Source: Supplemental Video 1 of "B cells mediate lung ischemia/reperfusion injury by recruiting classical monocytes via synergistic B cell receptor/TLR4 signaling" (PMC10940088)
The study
The authors use mouse left-lung hilar clamping and lung transplant models, plus human transplant samples, to ask whether B cells play a role in lung injury after blood flow is restored.

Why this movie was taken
It looks directly at B cells in a living transplanted lung. A wild-type C57BL/6 left lung, after 30 min of warm ischemia, was transplanted into a wild-type C57BL/6 recipient (syngeneic). About 3 million B cells from the spleens of β-actin-GFP mice were injected intravenously into the recipient and stand for recipient B cells (green). Dextran-rhodamine B, injected intravenously, labels blood vessels (red). Intravital two-photon imaging of the anaesthetised recipient began about 1 h after reperfusion. One panel, shown as a boxed 3D volume; each plane is about 220 × 240 µm. Printed clock runs from 0 to about 14 min 42 s over 46 frames (about 20 s apart). Scale bar 20 µm.

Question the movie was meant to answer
Are B cells seen in the transplanted lung soon after reperfusion, where are they relative to the vessels, and how do they move?

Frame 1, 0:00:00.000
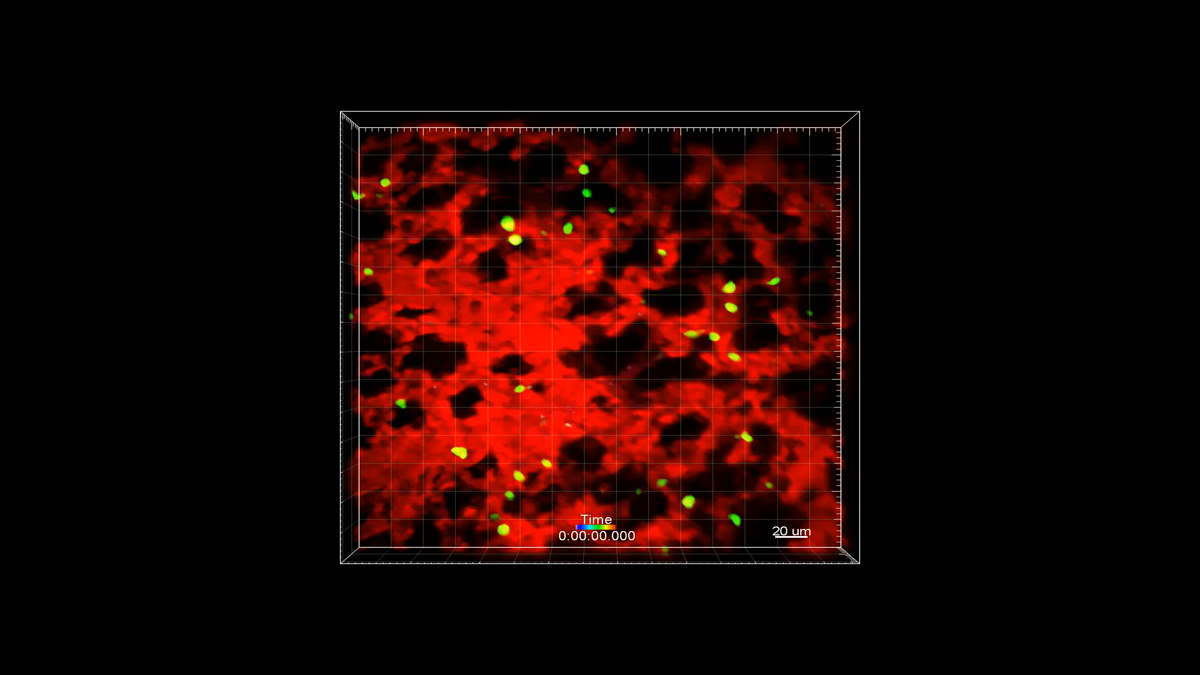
The transplanted lung is again carrying recipient blood, and recipient-type B cells are already in it about an hour after reperfusion. Rhodamine-dextran fills the plasma of the dense capillary mesh in the alveolar walls, and the rounded unlabelled gaps are mostly alveolar airspaces. Gas exchange depends on this thin barrier. Lung capillaries are about as narrow as a lymphocyte, so even in healthy lung white cells often deform and pause in transit. Ischemia followed by reperfusion can activate endothelium, promote leukocyte adhesion and make vessels leaky.

Roughly thirty GFP-positive cells are scattered through the volume, mostly singly with a few close pairs. Most are compact and about 5–8 µm across, as expected for small lymphocytes, while some are elongated, perhaps squeezed by a capillary or crawling. Many overlap the dextran, which suggests they are in or against vessels, though overlap in a projected volume cannot prove it. Others lie along septal edges or over dextran-poor areas, where they could be outside vessels or in poorly perfused ones. GFP marks only the injected cells, whatever their activation state, so the recipient's own B cells go unseen.

The broad dextran signal could include leaked plasma, but one frame cannot show that. The coming minutes should separate cells that are passing through from those that are lodged, adherent or crawling.

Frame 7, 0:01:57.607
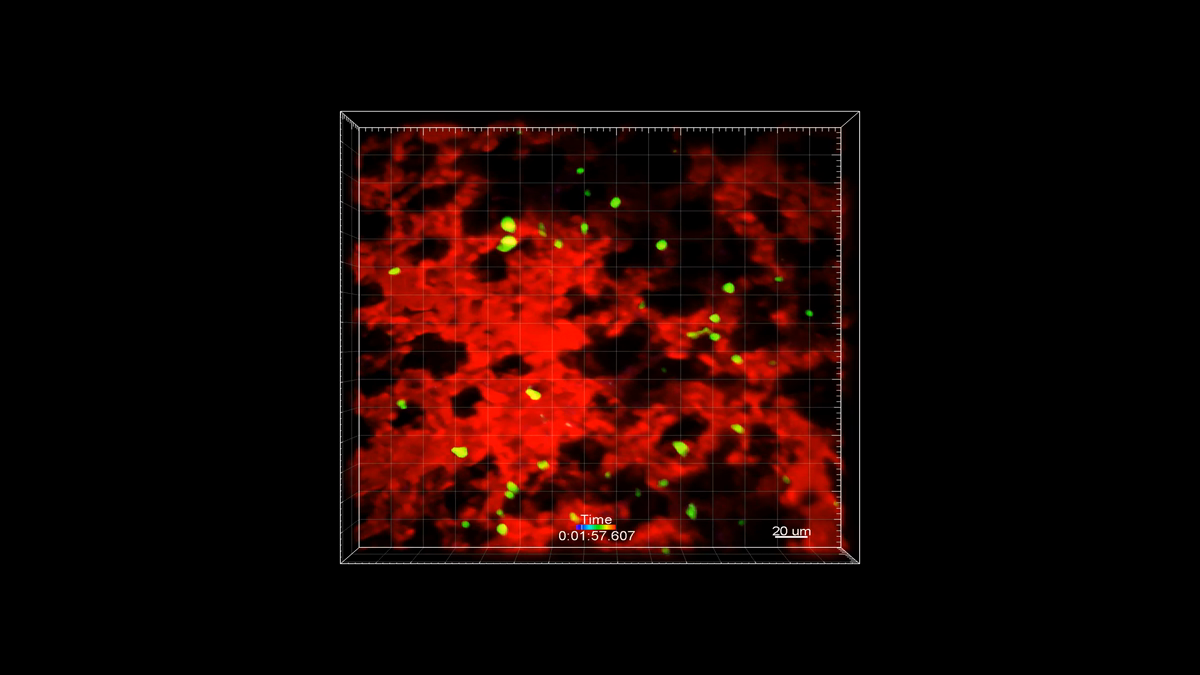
The B cells separate into behaviours: many are held in place, some creep in steps, and a few pass through. A close pair beside an airspace and several single cells keep their places for two minutes, too long for free flow, so they are lodged or adherent. One cell in a septum stays nearly still for about 40 s, then slides roughly 7 µm while stretching, and slows. Another advances about 17 µm along the capillary bed. Crawling, or blood pressure nudging a wedged cell onward, could each produce this stop-and-go. Two bright elongated cells appear for a single frame and are gone 20 s later, probably carried by flow, while another arrives beside an airspace and stays.

Dextran falls to about a quarter in a capillary loop around one B cell within 80 s, while the cell rounds up and stays in place. Its lost overlap therefore does not show that it left the vessel. Neighbouring septa dim too, so this is more than one plugged loop: plasma flow may have dropped regionally, though a small tilt in depth could look similar.

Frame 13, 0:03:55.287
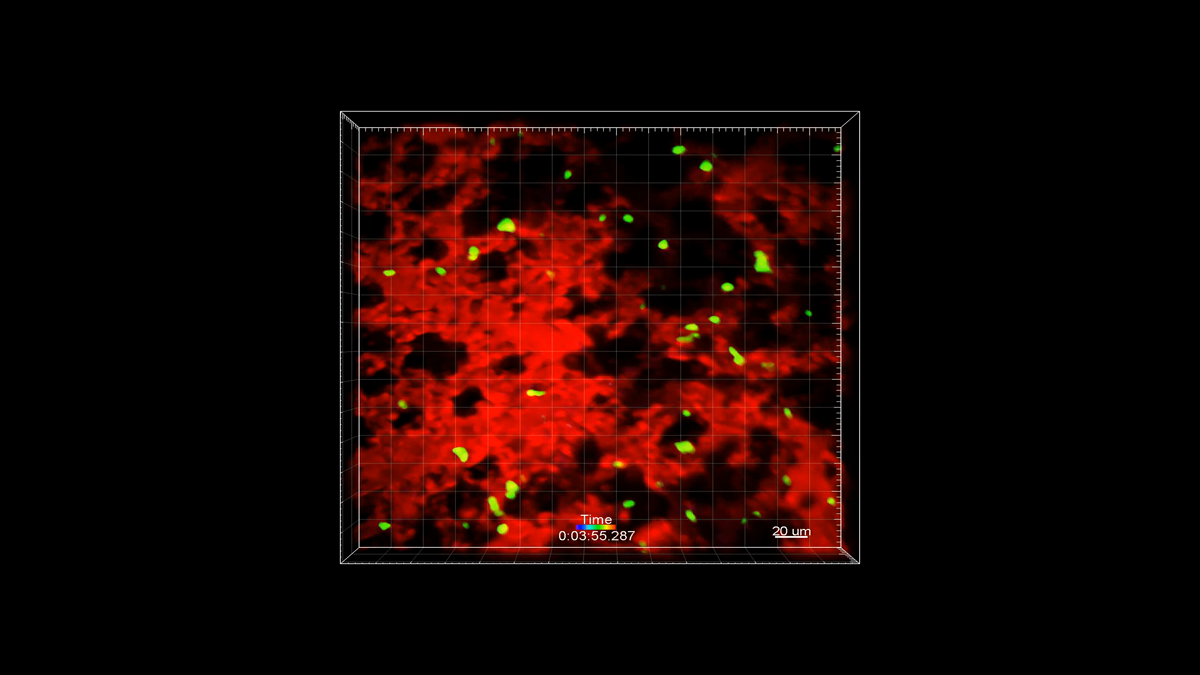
Retention in the graft looks reversible: B cells are arrested for minutes, then some go as others arrive. In the long-held pair beside an airspace, the lower cell dims and is gone by about 2:56 while its partner stays, so its arrest was temporary, though a move out of the imaged depth is possible. A cell in a septum vanishes within 20 s, more like flow than crawling.

Some arrivals stop beside cells already held. One appears beside a stationary cell at 2:56, and by 3:55 the two form a continuous elongated shape. A large irregular GFP body, perhaps two cells, appears at about 2:56 and persists. In a capillary bed this full of cells, such meetings could be chance; direct B-cell adhesion is unproven.

The cell that had advanced about 17 µm now turns back about 5 µm while its surroundings stay put. A reversal suits crawling better than a steady push from upstream, although local flow can also change direction. A cell on an airspace edge changes shape but holds its place. The airspaces stay dextran-poor, so no gross plasma flooding is visible.

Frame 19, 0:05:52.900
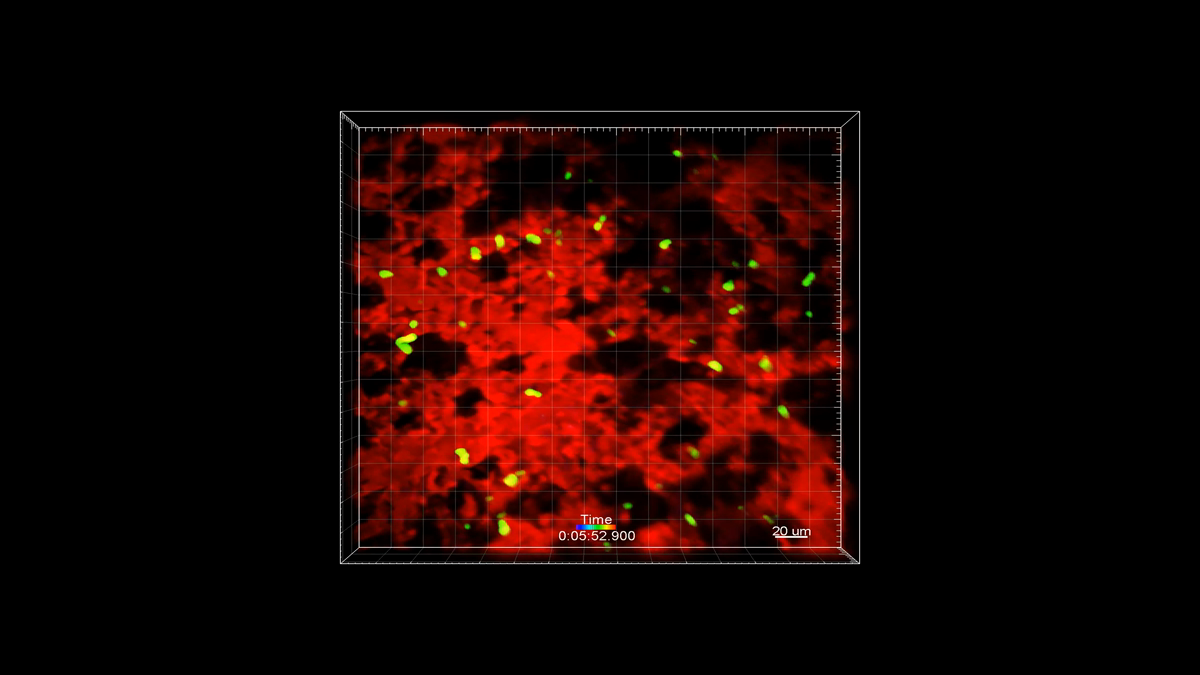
The graft keeps exchanging B cells: occupied sites empty while others fill. Around 4:14 the cells in view rise by roughly a third, then fall back by 4:54, as if a brief pulse passed through. The elongated shape formed at 3:55 resolves into two separate cells at 4:14, and both are gone by 4:34, so neither fusion nor lasting contact held them. The large irregular GFP body also disappears between 4:14 and 4:34. Losses this abrupt suggest cells freed into flow, perhaps as a shared narrow segment reopened, although movement out of depth is possible.

Elsewhere a cell appears at the edge of a large airspace at 5:33, and by 5:52 two elongated cells meet there in a V.

A slower mode continues alongside. One septal cell advances roughly 10 µm in two minutes and ends elongated, a pace compatible with crawling. The long-held cell on an airspace rim stretches, then dims sharply at 5:52, perhaps leaving or sinking deeper. Several others remain in place throughout, and the airspaces still exclude dextran.

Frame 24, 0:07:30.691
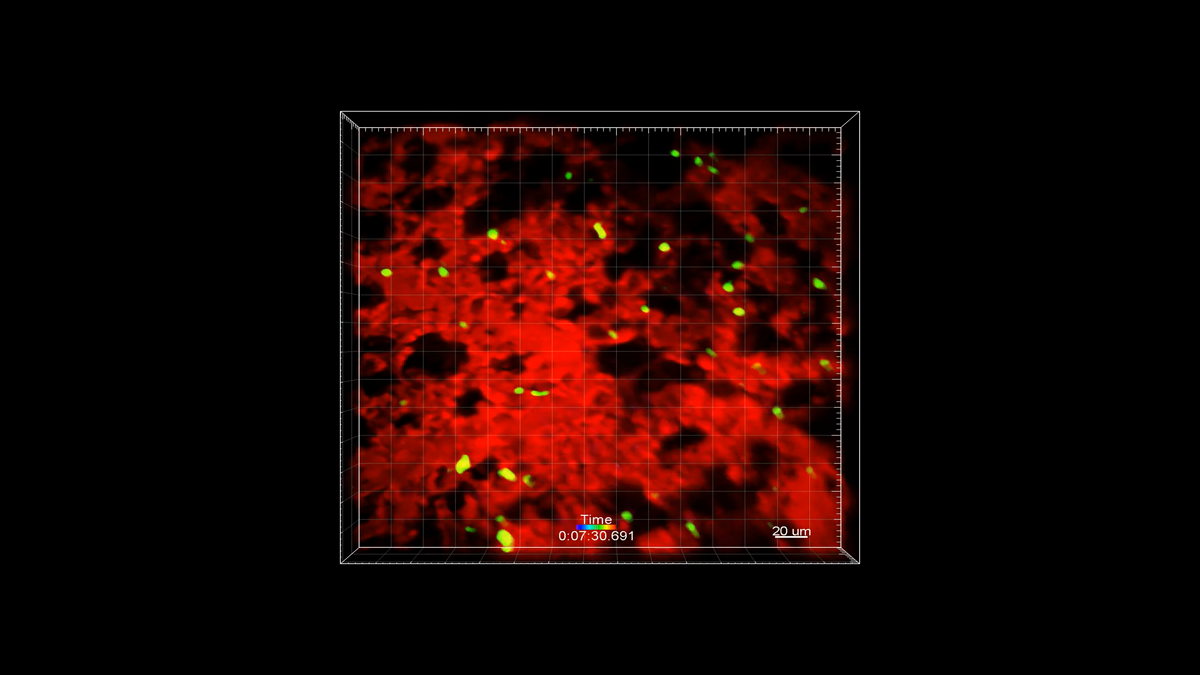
The graft's B cells keep swapping places, and part of the lung itself now shifts. The V-shaped pair beside the large airspace is gone by 6:12. A large GFP body, perhaps two cells, appears at 6:12 near the lower edge, where an earlier occupant had just faded, and is gone by 6:51. Such abrupt losses fit release into flow better than crawling.

Other cells hold on while changing shape. In a central septum, a second cell has settled beside a long-resident one by 6:51, and the two stay close but separate; the resident stretches into a thin curve about 10 µm long by 7:30, barely advancing. That fits a cell moulded by a narrow capillary or crawling, and neither proves adhesion.

Between 7:11 and 7:30 one airspace in the lower septa loses about half its dextran-free area in a single step, as the tissue around it slides just over 1 µm and tissue farther away hardly moves. A change in local inflation or depth fits this step better than gradual leakage, so cells changing there in that step may not have travelled. The largest airspaces stay dark.

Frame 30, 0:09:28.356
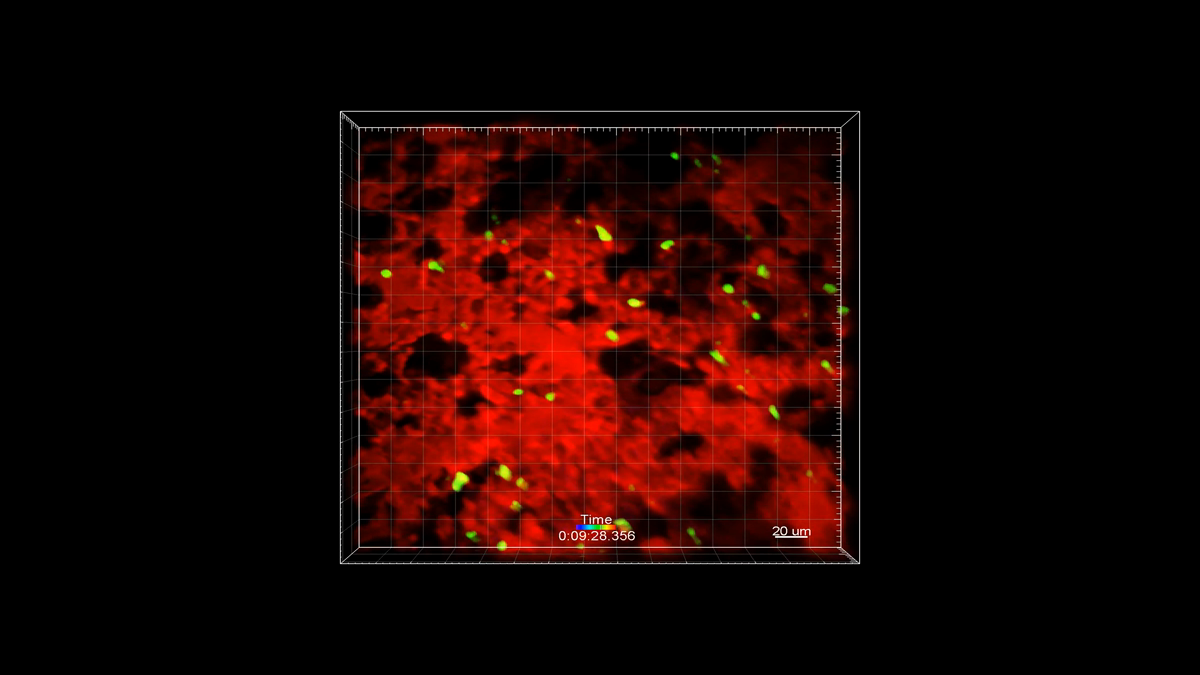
The B cells use both fast and slow movement in the reperfused graft, and this interval gives the clearest case for crawling. One bright cell in the lower septa advances about 10 µm over two minutes in small successive steps, rounding and lengthening as it goes, while a cell nearby hardly shifts. Tissue drift there is under 1 µm and cannot explain it, and about 5 µm/min suits a crawling lymphocyte, though slow pushing by blood pressure remains possible.

The thin curved cell in the central septum draws into its far end by 7:50, then stays compact and nearly still beside its resident neighbour. It could have pulled in its rear or slipped through a narrow segment. Another cell waits until 8:29, moves about 10 µm within 40 s, and stops again.

Flow still carries others: two bright cells appear only at 9:08. A large GFP body that had formed at the lower edge by 7:30 shrinks to one compact cell by 7:50, consistent with one of two cells leaving. The airspace that narrowed abruptly stays small rather than reopening, and the largest airspaces remain dextran-free.

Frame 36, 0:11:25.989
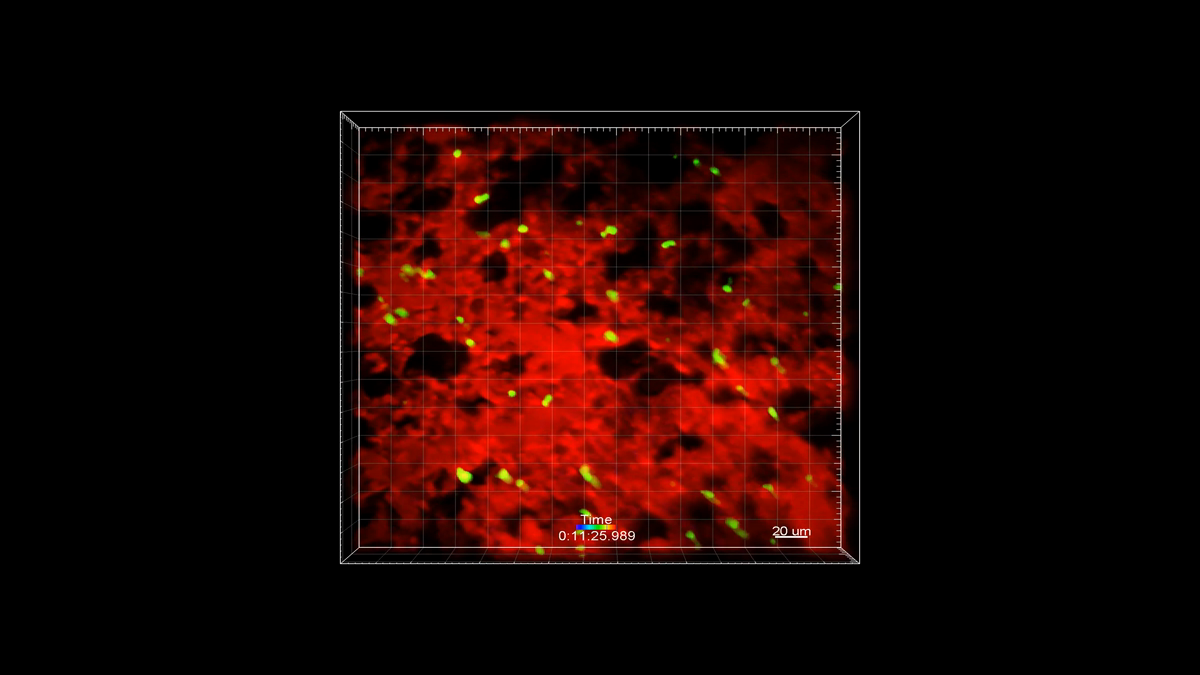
B cells keep turning over in the graft's capillary bed, and a septum near the centre shows one site exchanging its occupants. A newcomer stops beside a resident by 9:48; the resident is gone by 10:46, while the newcomer remains. A third cell appears nearby only at 10:07. Flow probably delivers and removes these cells, with arrest in between.

Another B cell settles on an upper airspace rim, lengthens by 10:27 and stays. Two creeping cells reverse. The one followed since the first minute moves back about 16 µm in small steps to the volume's edge, against its early advance. The bright cell that crept about 10 µm in the lower septa retreats about 4 µm. Turning back favours crawling over a constant push, though slow local flow can also reverse. In the lower septa, an elongated GFP body, one stretched cell or two overlapping, holds its place from 11:06.

Several cells near the lower edge brighten gradually while a neighbouring dextran-poor area fills in. Tissue shifting in depth could explain both, as could restored local plasma flow, so these are not clearly new arrivals. Long-held cells elsewhere barely move.

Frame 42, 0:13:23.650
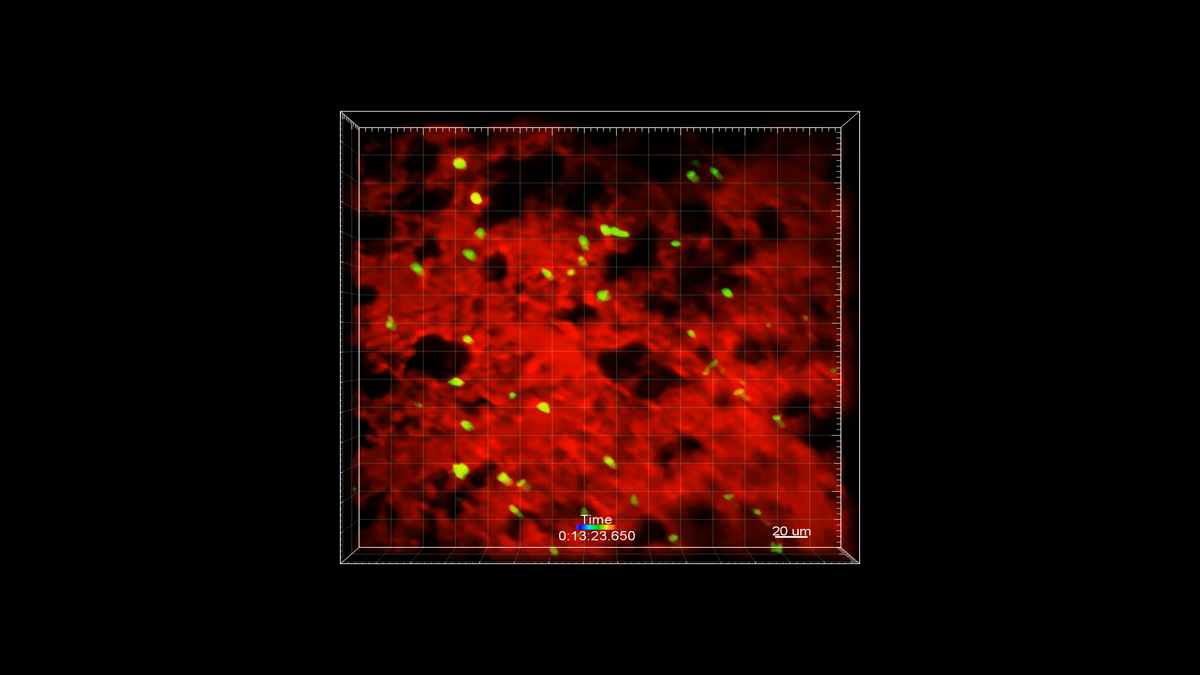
The B cells are still being caught and released, and even long arrests in the graft can end within seconds. The resident beside the central airspace holds until 12:44 but is gone at 13:04, when a cell occupies a septal site about 28 µm away. This could be the same cell carried by flow or a different arrival.

Below the left airspace, a B cell appears at 12:24, shifts only slightly, then moves about 14 µm within 20 s and stops again. A wedged cell suddenly pushed onward by blood pressure fits this jump better than steady crawling. Cells visible only at 12:05 or 12:24 are probably passing in flow.

The large GFP body in the septa beyond the central airspace breaks into dim, branched shapes, perhaps overlapping cells separating or sinking deeper. The elongated body lower down is replaced by 11:45 by a compact cell about 12 µm away, which then barely creeps. Several lower-left cells stay lodged throughout.

The largest airspaces still exclude dextran, but in the tissue that shifted earlier few dark gaps remain and the capillary mesh looks softer. Tissue tilting in depth or leaked dextran could each do this.

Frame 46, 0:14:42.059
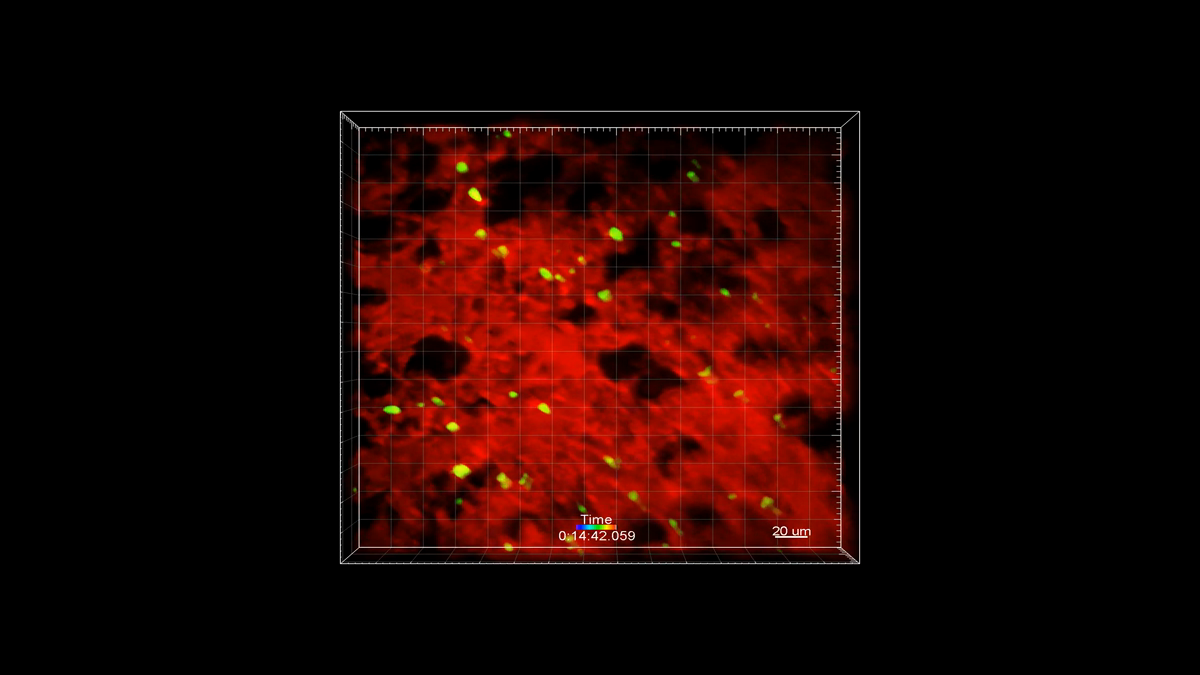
The B cells keep moving by arrest, brief advance and release to the end, with no sign of settling into one state. Below the left airspace, one cell jumps about 8 µm within 20 s, then holds for a minute, which suits a wedged cell pushed onward. Its neighbour on the airspace rim, stationary since 13:04, is gone at 14:22. By contrast, a cell in the lower septa advances about 9 µm in small steps while brightening, compatible with crawling plus some depth change. Beside the upper central airspace, an elongated GFP body shortens to one compact cell, through loss of a partner or contraction of a stretched cell.

Another elongated cell appears beside a resident only at 13:43, probably passing in flow. Several residents, including a large lower-left cell, stay lodged.

One small upper-left airspace partly fills, mostly in the last 20 s, as nearby cells fade; a depth shift could explain both, so this is not clear leakage. The largest airspaces stay dark at their cores. The movie thus supports early B-cell retention in or against the capillary bed, brief for many cells and lasting for a few, but cannot establish adhesion, exit from vessels or injury.

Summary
In this freshly reperfused graft, recipient-type B cells move through a capillary network about as narrow as they are. Most spend time held in or against it, and some advance in steps. About thirty GFP-positive cells are present at 0:00 and thirty-five at 14:42, with a brief peak near 4:14. In the half of the volume where tissue moved least, counts in the last third are about 30% higher than in the first, possible slow accumulation on top of exchange.

Three behaviours recur. At least four cells can be followed from 0:00 to 14:42. Others stop for minutes and then vanish within 20 s, as at 4:14–4:34 and 12:44–13:04, probably released into flow. A few advance in small steps, most clearly about 10 µm between 7:30 and 9:28, and two later turn back, which favours crawling. Abrupt jumps of 8–14 µm after 12:44 better suit wedged cells pushed by blood pressure.

The tissue changes too. The left large airspace stays dextran-free, while the central one narrows around a dark core. Between 7:11 and 7:30 a smaller airspace halves in one step as nearby tissue slides, and many gaps there shrink afterwards. Late parallel tails on many cells probably reflect tissue or depth movement, not crawling shapes.

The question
The movie answers partly. Presence is clear: B cells are in the graft from 0:00, about an hour after reperfusion, and in every frame. Position is only partly resolved. About 80–97% of cells have dextran around them, against 65–81% of random positions, suggesting an intravascular or perivascular location. Overlap in a projected volume cannot separate inside from outside, and no exit from a vessel is seen. Movement is described reasonably well: arrest, slow stepping, reversal and sudden loss appear across 0:00–14:42. Sampling every 20 s misses fast transit and blurs identities. Without an uninjured lung or another cell type, the movie cannot tie retention to injury or to B cells specifically.

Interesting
1. A creeping B cell advances about 17 µm by 1:57, turns back, and retreats about 16 µm between 9:28 and 11:25; another reverses after 9:48. Steady pressure should not do this, so active crawling is likely, though capillary flow can reverse. I am moderately sure. T cells with overactive integrin control are trapped in lung capillaries through LFA-1 (PMC10399222), so image faster with LFA-1 blocked, alongside labelled red cells. Meetings between arrivals and residents, by contrast, are no commoner than chance.

2. Dextran fades around a B cell on the right within 80 s of 0:00, along with neighbouring septa, and partly returns by 7:50, while the cell stays in place. Regional plasma flow may have stopped and restarted. My confidence is low, because tissue tilt could mimic it. Track labelled red cells or microbeads alongside a fixed structural marker.

3. Small dextran-poor gaps shrink, especially on the right, with one abrupt step at 7:11–7:30 and slow filling after. The step with local sliding points to tissue movement or altered inflation; the slow part could also be early leakage or capillary reopening. I am confident of the change, not its meaning. Compare small and large dextrans, label airspaces, and register to collagen signal.

